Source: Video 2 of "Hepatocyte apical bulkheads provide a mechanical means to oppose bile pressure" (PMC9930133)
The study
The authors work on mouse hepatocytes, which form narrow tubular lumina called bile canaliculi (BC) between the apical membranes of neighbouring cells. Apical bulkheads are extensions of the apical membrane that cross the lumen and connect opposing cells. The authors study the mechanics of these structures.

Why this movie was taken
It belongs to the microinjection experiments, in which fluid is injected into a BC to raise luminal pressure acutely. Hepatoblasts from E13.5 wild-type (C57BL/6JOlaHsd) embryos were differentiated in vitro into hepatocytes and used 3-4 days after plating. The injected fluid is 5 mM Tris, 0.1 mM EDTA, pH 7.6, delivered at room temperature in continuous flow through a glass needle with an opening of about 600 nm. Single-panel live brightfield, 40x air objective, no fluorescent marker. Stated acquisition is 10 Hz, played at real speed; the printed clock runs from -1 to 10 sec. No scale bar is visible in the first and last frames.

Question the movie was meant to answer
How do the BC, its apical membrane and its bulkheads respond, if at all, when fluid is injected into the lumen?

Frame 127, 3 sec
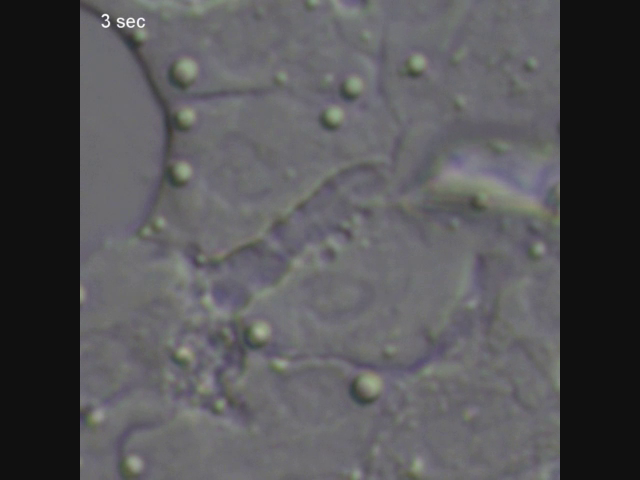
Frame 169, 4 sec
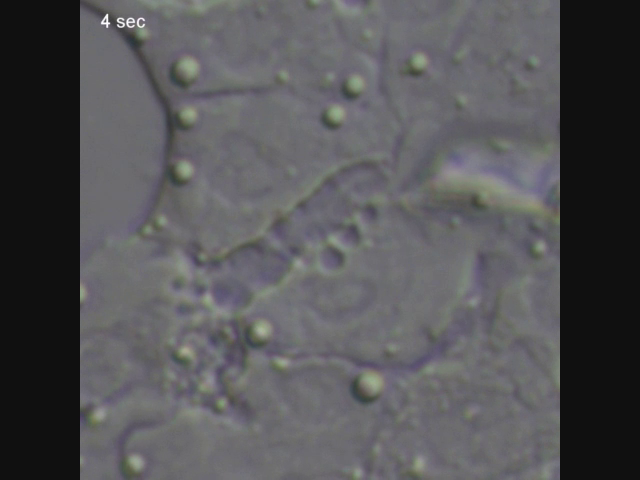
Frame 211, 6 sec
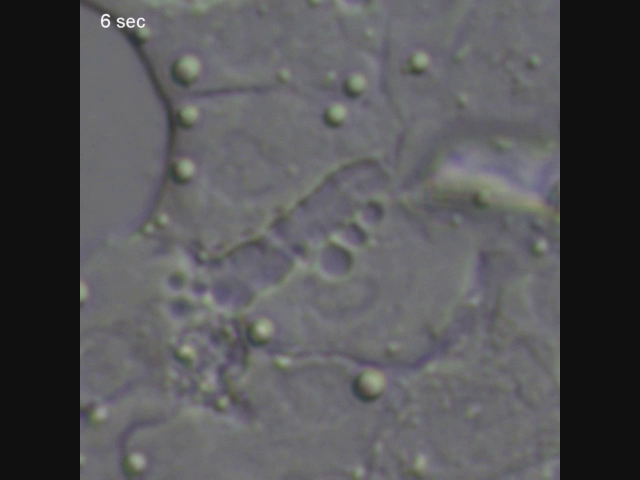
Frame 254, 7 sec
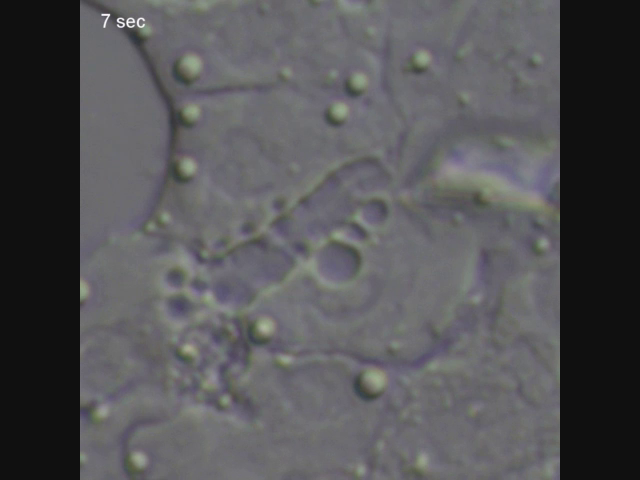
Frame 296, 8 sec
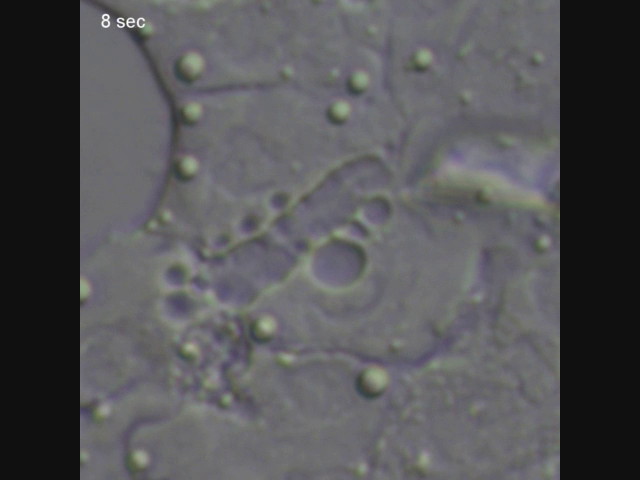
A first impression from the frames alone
Blebs form on diagonally opposite walls: lower cell on the needle-side half, upper cell on the far half. Frames: the main lower-cell blebs all arise on the needle-side half of its wall. The upper-cell blebs arise at and beyond the partition, toward the far end. The opposite wall in each half stays largely smooth. The notes explain the difference as one of timing between two cells, but position along the tube matters as well. Inference: the partition may divide the tube into mechanically different compartments, or each cell may have a weak and a reinforced apical stretch, for example depending on which cell supplies the bulkhead. Later pressurisation of the far half does not explain it alone, because far compartments widened early and far-end pockets were visible by about 3-4 sec.

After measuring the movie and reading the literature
Blebs favour opposite walls, not split by bulkhead
In one injected channel between two liver cells, all four blisters of the lower cell formed on the stretch nearer the needle and most blisters of the upper cell formed elsewhere, but the dividing point is not the cross-bridge in the channel, and one channel cannot show what causes the pattern.

The test this claim most needs, bleb positions across many injected canaliculi, cannot be run: there is one tube, one injection and no actin marker.

In that tube the asymmetry is real in the imaged plane. After drift correction, 4 of 4 lower-cell blebs lie between the bulkhead and the needle (s about 89 to 168; lower anchor at 82), and the lower cell's far wall stays quiet (rms change 2.5-4.2 against peaks near 29 at blebs). Of three main upper-cell blebs, 2 of 3 lie on the far side. The third, at s=96, lies 14-27 px (about 1.5-2.8 um) on the needle side of both bulkhead anchors, as the published 8 s panel also shows. A small late vesicle appears on the upper side at the needle tip, perhaps from needle damage. The bulkhead is therefore not the dividing line, and side against cell gives p=0.14, or 0.43 with that vesicle.

The compartment explanation is poorly supported. Both halves widened by frame 61. In Video 3, a single laser-cut canaliculus, all three stations narrowed in the same new frame, so pressure passes bulkheads there. The paper describes each bulkhead as two halves, one from each cell, which leaves no basis for asking which cell supplies it.

One measurement went against my first reading. Over all nine blebs, those nearer the needle start earlier (rho=-0.73, p=0.025; p=0.10-0.11 at stricter thresholds), although among the five outside the lower cell the trend is absent or reversed. Needle distance and cell identity are confounded, so a needle effect on the lower cell is a serious rival. Against it, the facing upper wall stays smooth and the fourth onset is at the far tip (frame 121). The upper wall near the needle also moved out by up to 10-11 px without a large bleb, so stretch alone does not set the sites.

I favour patchy cortex strength under shared pressure, at 0.50. This is inferred, in line with how inverse blebs are explained elsewhere. Tilt, curvature and out-of-plane blebs remain open.

The paper reports the blebs and the surviving bulkhead, and Fig. 3b shows the pattern, but no passage or plot I found describes bleb positions. What is left as new is one tube's bleb map: a small addition to a known phenomenon.

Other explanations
1. Needle effect on the nearby lower cell, by contact, jet or local pressure (0.33). For: the first three blebs (frames 70-94) are the three nearest the needle on that wall; all-9 onset trend; late vesicle at the tip. Against: the facing upper wall at s=110-200 stays smooth; the next onset after those three is at the far tip (frame 121). Not exclusive of the main reading.
2. Geometry or tilt (0.12): a tilted tube hides out-of-plane blebs, or curvature picks sites. For: lower wall scalloped by frame 61; curvature guides blebs in Dictyostelium. Against: no direct test; a single brightfield plane cannot exclude it.
3. Bulkhead divides mechanically different compartments or sets a reinforced half (0.05). For: 4 of 4 lower blebs stop at the lower anchor. Against: 1 of 3 main upper blebs is on the wrong side; both halves widen together; V3 pressure crosses bulkheads; each bulkhead has one half from each cell.
Drift, splicing and gross defocus do not explain it.

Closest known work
Nearest: PMC9930133 (source, opened): same movie, same inward blebs and surviving bulkhead. Left as new: only the map of bleb positions in this one tube. It cites Gupta et al. 2017 for inward blebs in cholestatic canaliculi (not found in my searches, not opened).
PMC9944300 (opened, passages): inverse-bleb model, pressure plus locally weakened cortex; endothelial vacuoles, no bulkheads.
PMC7603353 (opened, passages): inverse blebs in vessel lumens from weak membrane-cortex attachment and pressure; different tissue.
PMC5532237 (opened, passages): bleb site predicted from cell shape in Dictyostelium; different cells, outward blebs.
PMC8329733 and PMC10481669 (opened, passages): bulkheads in development and disease; no bleb-position map in the passages found.

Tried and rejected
Disc-minimum onsets were dropped where neighbouring dark structures entered the disc (bleb at s=96 gave frame 118); fixed-disc means were used. Lower-wall tracking in the needle half jumped between wall and bleb edges and was not used. Dark-blob segmentation mixed lumen and blebs; position check only. I first treated onset as unrelated to needle distance; with the lower cell included that does not hold, so the needle rival was raised from 0.20 to 0.33. Bulkhead as the dividing line was rejected by anchor positions.

